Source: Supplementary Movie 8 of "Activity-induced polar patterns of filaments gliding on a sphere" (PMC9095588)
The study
A cell-free system. The authors enclose short actin filaments (about 0.6 µm), biotinylated heavy meromyosin motors and streptavidin in giant lipid vesicles. The motors are anchored to the inner face of the membrane and, fuelled by ATP (with a regeneration system), propel filaments along it. PEG pushes the filaments onto the membrane. The authors ask how filaments organise on a closed, curved surface.

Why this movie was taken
It follows one vesicle at 600 nM encapsulated actin, the highest concentration used (range 100-600 nM). Only actin filaments are fluorescent (Alexa Fluor 488 phalloidin), shown in false colour, apparently from dark purple (low) to yellow (bright). Motors and membrane are not labelled. Single panel, confocal; probably a projection of a stack, but whether it covers the whole vesicle or one hemisphere is not stated for the movie. The printed clock (read as h:min:s) runs from 00:00:00 to 01:05:52 over 39 frames, about 104 s apart if evenly spaced. Scale bar 10 µm.

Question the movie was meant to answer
How are the filaments arranged on the vesicle surface at this concentration, and what happens to that arrangement over about an hour?

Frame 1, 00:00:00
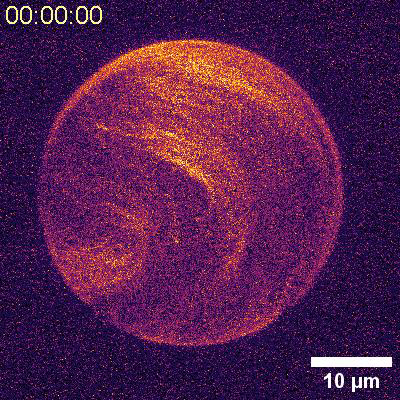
This vesicle is a closed gliding assay. Heavy meromyosin, held by streptavidin on the inner membrane face, hydrolyses ATP and pulls on actin. As known from flat gliding assays, myosin heads step toward the barbed end, so each filament slides with its pointed end leading. PEG depletion keeps filaments against the membrane, where crowded neighbours collide and can align, so motion that is individual at low density can become collective. Curvature adds a constraint: aligned filaments cannot cover a sphere without defects, and streams that meet no boundary must turn, close on themselves or collide. The movie asks which arrangement 600 nM actin adopts, and whether it lasts.

Actin is already unevenly distributed. Filaments are concentrated in a broad band near one pole, a curved stream sweeping across the middle and bending sharply, and a patch near the opposite side, with sparser membrane between them. These structures are several micrometres wide and up to tens long on a vesicle about 37 µm across, far larger than one 0.6 µm filament, so many filaments must be grouped together. The curved shapes suggest streams following one another, probably around a swirl, but one frame cannot show motion, direction or polarity. The bright rim partly reflects viewing the membrane edge-on.

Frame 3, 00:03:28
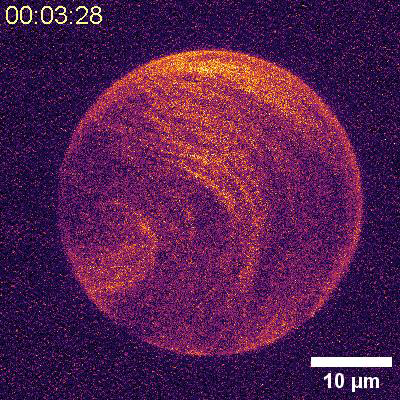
The actin pattern holds its large-scale layout for three and a half minutes while its internal detail is rearranged. The whole vesicle drifts by a few micrometres, carrying the pattern with it, so that shift is not gliding. Relative to the vesicle, the polar band, the curved stream and the opposite patch stay in place to within about a micrometre. Within them, the dense inner edge of the stream softens and its faint outer tip fades. The rest spreads into several roughly parallel strands that turn smoothly into a more continuous lower arm, and the patch gains a clearer hooked edge.

Such changes fit motors steering filaments along shared curved paths. HMM on glass can move actin at micrometres per second (PMC5524339), but that is the wrong yardstick here: in this study's own dilute vesicles, where HMM sits on a lipid membrane, streams advance at 40–50 nm/s. At that speed a free stream would travel 4–5 µm between frames and 8–10 µm over this interval, so a moving front should be obvious. No front moves that far. The filaments are therefore either flowing through standing, continuous lanes, where flow leaves no visible mark, or largely held up by their neighbours; flow direction remains unresolved.

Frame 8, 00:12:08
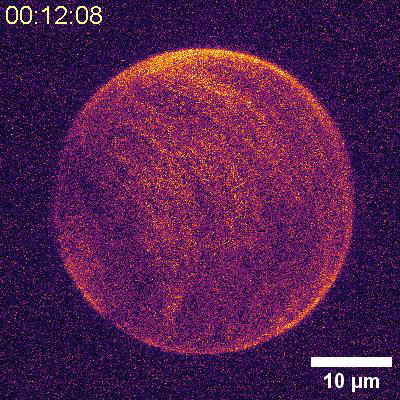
The actin streams first hold still, then shift together in a single step, most simply because the vesicle turns. Until about 00:07 the curved stream still faces the hooked patch. By 00:08:40 the patch has swung roughly 20° toward the vesicle's edge, and the arm bordering the sparse region lies about 8–9 µm closer to that side. If it is the same arm, that is about 0.08 µm/s, nearly twice the 40–50 nm/s at which streams advance in this study's dilute vesicles and far more than any shift in the minutes before. Arm and patch move the same way at once, as expected when the whole sphere rotates and brings new membrane into view, rather than when filaments glide.

Rotation need not be the whole story. The arm is also steeper than before, and by 00:12:08 the actin in the middle of the face is a broad sheet of faint arcs, with a short streak near the lower pole, while the upper polar band persists. Part of this sheet may simply be a less dense region that has turned to the front, and part may be filaments spreading out of their lanes; these frames cannot separate the two. Bleaching is unlikely, because the signal drops by only about 6% in the same step and then stays level.

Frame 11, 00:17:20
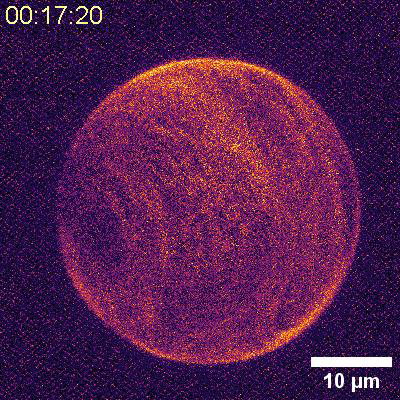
Actin now shows a distinct curved stream where the face looked diffuse at 00:12, but much of the change comes from the pattern continuing to turn. Over these five minutes the visible pattern shifts sideways by roughly 13°, about 4 µm at the middle of the face, in the same direction as the earlier jump, as slow vesicle rotation or a coherent drift of all the streams would produce. The sparse area that bordered the arm is carried toward the vesicle's edge.

Local rearrangement adds to this. The polar band extends toward the vesicle's middle and narrows into an oblique stream by 00:15:36, and its dense part then lies several micrometres deeper into the visible face. A sideways turn would not bring it nearer the middle in that way, so filaments probably advance along the stream, at roughly 0.02 µm/s, about half the 40–50 nm/s of free streams in this study. On the sparse side, thin arcs nest around a rounded, actin-poor area, as expected if neighbouring filaments align around a core they leave nearly empty; whether they circulate is not resolved. Overall contrast is only slightly higher than at 00:12, so this is a modest gathering, not a full recovery of the opening order.

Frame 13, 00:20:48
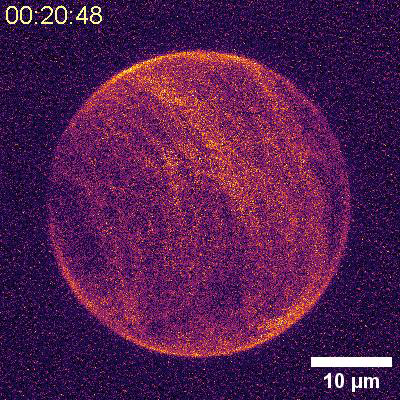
Actin tightens further into an oblique stream, and a sparser strip now separates that stream from the upper pole, so the earlier broad polar cap has become a distinct lane. The lane's dense part reaches the middle of the visible face, but after allowing for the vesicle's own drift the pattern has moved sideways by only about 2 µm, roughly 0.01 µm/s.

A thinner, steeper strand on the sparse side stands out as a fork by 00:20:48. The strand is not splitting off now: two strands of similar brightness already lay about 20° apart, some 6–7 µm, at the same latitude at 00:15:36, and their separation has changed little since. What changes is the balance, because the oblique stream has grown denser while its neighbour has not. Probably these are two neighbouring streams that draw together toward the upper pole, and alignment keeps each coherent. Two lanes on opposite faces could also look forked if the projection overlays them. The continuing slow turn can carry the sparse strip into view, but does not readily explain the narrowing.

The nested arcs around the actin-poor area are less distinct and that area is nearing the vesicle's edge, so evidence for a swirl there is weaker.

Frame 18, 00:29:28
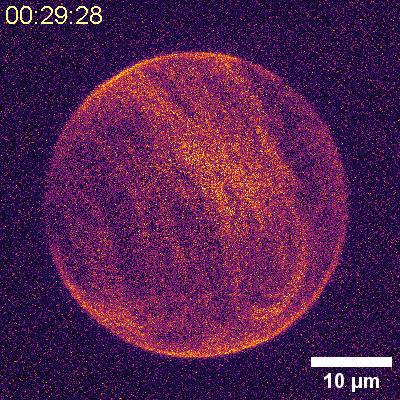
The dense actin lane broadens: its densest part becomes roughly twice as wide between 00:20:48 and 00:29:28. Filaments fill much of the sparser space between the oblique stream and the strand on its far side, which forms a fairly sharp outer border, so these two lanes appear to merge into one band. The strand on the near side, the other arm of the earlier fork, does not visibly join it; it fades where it lies by about 00:24. Probably collisions draw filaments from neighbouring lanes onto similar headings, although strands on opposite vesicle faces could add their signals in a projection.

The slow turn of the whole pattern continues, by some 12° in nearly nine minutes. Toward the lower pole, it brings away from the vesicle's edge an arm that continues the band's outer border and hooks back inward. The bent arm was already visible as a bright curve at the edge, so much of its appearance is exposure, not new growth. The hook suggests a tight turn in filament orientation, as expected somewhere on a closed surface, but gliding along it is not resolved. The turn accounts less easily for the near strand's loss or the band's broadening. Strands therefore seem shorter-lived than the main lane.

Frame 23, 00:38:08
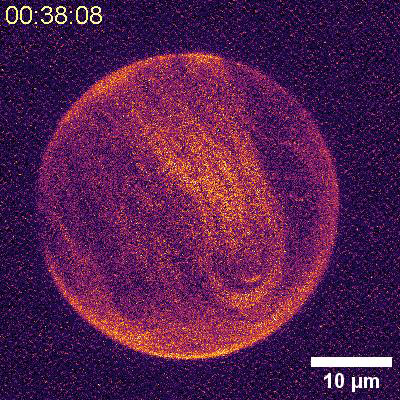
The actin arm that was only a hook at 00:29:28 now shows a full turn. By 00:32:56 it curls round a small actin-poor core, and by 00:38:08 a rounded U joins both sides of the dense band, with a short arc nested inside it. The nesting is less distinct at 00:34:40 but returns in nearly the same place, which favours a lasting structure over chance overlap of strands.

Filament orientation turns by half a revolution around the bend, so the U has the texture of a +1/2 defect; it could also be one end of an elongated swirl. Aligned order on any sphere must contain defects totalling +2, so sharp turns like this are expected somewhere. Two processes could hold it: motors driving filaments round the bend while collisions keep neighbours parallel, or streams meeting at mismatched headings and blocking each other. In other vesicles of this study, at 300 nM, two colliding streams jam around a +1/2 defect that does not resolve. The frames resolve neither circulation nor polarity, so they do not choose between the two.

Relative to the vesicle, the inner arc moves inward only about 1.3 µm from 00:32:56 to 00:38:08. The continuing slow turn of the pattern probably exposed more of the U, so some of its apparent closure reflects viewing angle. The broad band persists, again outlasting finer strands.

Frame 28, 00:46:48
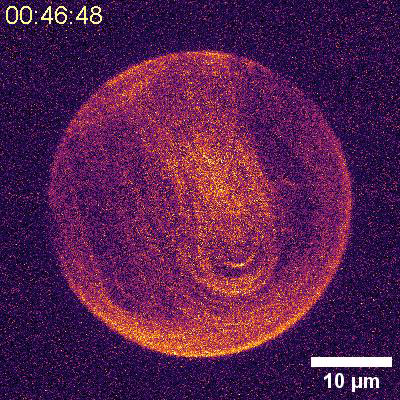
The turn is now the most durable fine structure in the actin pattern: the U, its actin-poor gap and the short inner arc stay recognisable in every frame for nearly nine minutes, with the U and arc 2.3–3.3 µm apart. The half-turn of orientation around it persists too, which supports a stable +1/2-like defect. Earlier strands faded within minutes. Continuous filament turnover through the bend would explain its persistence, but so would a jam. A free stream in this study would have advanced 20 µm or more in that time, whereas this bend barely moves, so a largely arrested structure is the simpler reading.

Relative to the vesicle, the arc creeps a little over 1 µm until 00:45, then shifts about 1.5 µm in the last 104 s, while the broad band swings from oblique to steeper. Because U and arc move together, rotation of the vesicle is a strong candidate for that step. Slow migration of the whole pattern remains possible. Faint outer arcs now parallel the U, suggesting that neighbouring filaments align with the bend.

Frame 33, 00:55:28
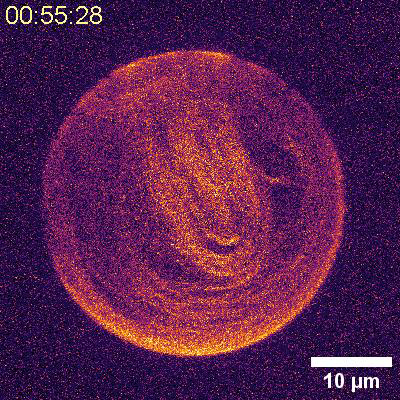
The turn endures but is remodelled: actin accumulates in its bend, which then loosens. The base of the U thickens into a dense crescent from about 00:50 to 00:53:44, and by 00:55:28 it dims and separates into thinner strands, while the inner arc and a narrower gap remain. Probably filaments crowd where the bend obstructs them and then spread across neighbouring tracks, although circulation is still unresolved.

Between the U and the lower pole, actin now forms several fine nested arcs, extending the bend's alignment many micrometres outward, as expected around a +1/2-like defect or swirl end.

Relative to the vesicle, the inner arc advances about 4 µm toward the middle by 00:53:44, roughly 0.01 µm/s, then slips back slightly. A short streak in the sparse area beside the band advances less than 1 µm over the same time. Rotation large enough to move the arc should have carried the streak about 3 µm the same way, or the opposite way if it lay on the far face; it did neither. Most of the advance is therefore the turn migrating through its surroundings, not the vesicle rotating. Arc and streak shift back together in the last step, which could include some rotation. At about a quarter of the 40–50 nm/s of free streams in this study, the defect is creeping, not streaming.

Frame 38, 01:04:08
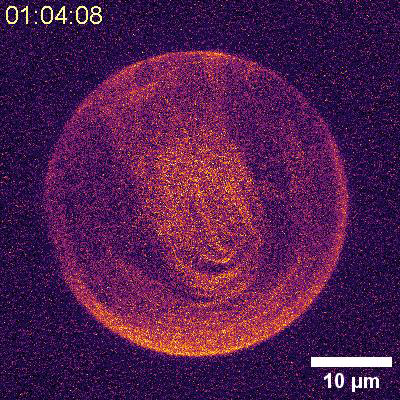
The actin turn now retreats, so its inward migration was not steady. Relative to the vesicle, the inner arc moves about 2.5–3 µm back toward the lower pole by 01:00:40, roughly 0.01 µm/s, then nearly stops. The U and its actin-poor gap survive throughout. The streak beside the band also moves poleward, but by only about half as much and mostly later, so vesicle rotation may contribute without explaining everything.

Around this turn, order is less durable. The fine outer arcs blur after 00:55:28 and return only in part, while the dense band is shorter and more oval by 01:04:08, its strands less distinct. Probably filaments keep leaving and rejoining the tracks while the bend, a defect-like feature, persists.

The streak, perhaps a small bundle, brightens to its clearest around 00:59 and lasts until 01:02:24; 104 s later only about a third of its contrast remains, close to the noise. Motors may have dispersed it or drawn it into the band. The whole vesicle dims by only about 6% in that step, too little to hide the streak, but fine detail also weakens, so a focus change could have contributed.

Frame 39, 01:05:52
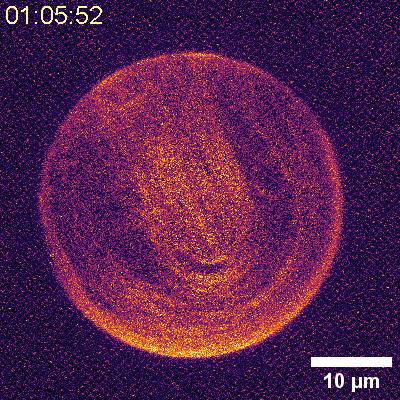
Actin regains order around a turn that has almost stopped moving. After allowing for vesicle drift of about 0.7 µm, the inner arc and its actin-poor gap stay within a few tenths of a micrometre of their last position, so the poleward retreat has paused. Between the U and the lower pole, filaments that had blurred into a sheet appear again as broad curved lanes parallel to the bend. The dense band has straighter borders and extends farther toward the upper pole. Signal and sharpness both recover in this step, so some of the returned detail may be restored focus and not new alignment. The streak beside the band stays at no more than a weak trace where it last lay although other detail returns, which makes dispersal or absorption somewhat likelier than a focus change.

Over the hour, 600 nM actin therefore changes slowly and stays crowded. Dense bands persist, fine arcs dissolve and re-form within minutes, and the turn, first clear by 00:33, outlasts them, creeping at about 0.01 µm/s where free streams in this study advance at 40–50 nm/s. Nothing crosses the vesicle as a travelling front, and neither a steadily circulating vortex nor a moving polar band emerges. That fits filaments jammed by their neighbours around a defect that cannot resolve, with residual motor activity reshaping the edges. Filament polarity and any flow within the lanes remain unresolved.

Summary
Membrane-anchored heavy meromyosin, fuelled by ATP, propels short actin filaments along the vesicle's inner face. PEG holds them against the membrane, where crowding can align neighbours. A sphere cannot carry aligned order without defects. At 00:00 actin already forms a polar band, a curved stream and a patch, all far larger than one filament. By 00:08:40 the arm and patch have swung round together by 20° or more, most simply because the vesicle turned. The pattern then keeps turning slowly the same way until about 00:47, so part of what appears is new membrane coming into view. Within that turning frame, an oblique stream sharpens by 00:17–00:21, a neighbouring strand fades by 00:24, and the stream broadens into one band by 00:29. A hooked arm comes off the edge and, from about 00:33, shows as a U-shaped turn around a small actin-poor core. The U survives to 01:05:52, while nested outer arcs appear, blur and partly re-form. It creeps inward until 00:53:44, retreats until about 01:00:40, then nearly stops. Apart from the one jump, shifts are roughly 0.01–0.02 µm/s, below the 40–50 nm/s of free streams in this study's dilute vesicles. This fits crowded, largely arrested filaments with residual activity.

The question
At 600 nM, actin forms dense curved streams and a broad band separated by sparse membrane, not a uniform coat (00:00:00, 00:29:28). The arrangement evolves slowly without resolving: strands fade or fill in (00:20:48–00:29:28), while a band ending in a tight turn persists from about 00:33 (00:38:08, 00:55:28, 01:05:52). The authors describe this vesicle as globally jammed, and the movie supports much-reduced activity: after 00:33 the pattern resembles itself over 12 minutes more closely than in the study's single-stream vesicle (100 nM) or its 600 nM polar-band vesicle, and less than in its 300 nM jammed vesicle. Vesicle size and rotation limit that comparison. Total actin signal is nearly the same at start and end, so bleaching does not explain the changes. The movie does not show gliding direction or polarity, so hidden flow along continuous lanes is not excluded. One vesicle cannot establish concentration dependence, and uncertain coverage prevents counting all the defects.

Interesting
First, the U encloses a lasting actin-poor gap with a short inner arc (00:55:28, 01:05:52). Filament orientation turns by half a revolution around it, the texture of a +1/2 defect. In this study's 300 nM vesicles, two colliding streams jam around such a defect, so the U may mark an unresolved collision; the end of a swirl remains possible. Imaging sparse, differently labelled filaments every few seconds across the whole vesicle would show flow and polarity.

Second, the turn creeps about 4 µm inward, then retreats about 3 µm. A nearby streak moves much less during the advance, so rotation of the vesicle cannot explain most of it; defect motion under shifting filament forces is likelier. Membrane-bound fiducials would separate the two, and ATP depletion would test motor dependence.

Third, the brightest edge changes from the upper to the lower pole, crossing over near 00:28. Actin may migrate between regions, but the slow turn of the pattern or focus could contribute; my confidence in net transport is low. Whole-vesicle stacks with a membrane dye would measure transport, and photobleaching one region would distinguish filament turnover from a jammed deposit.

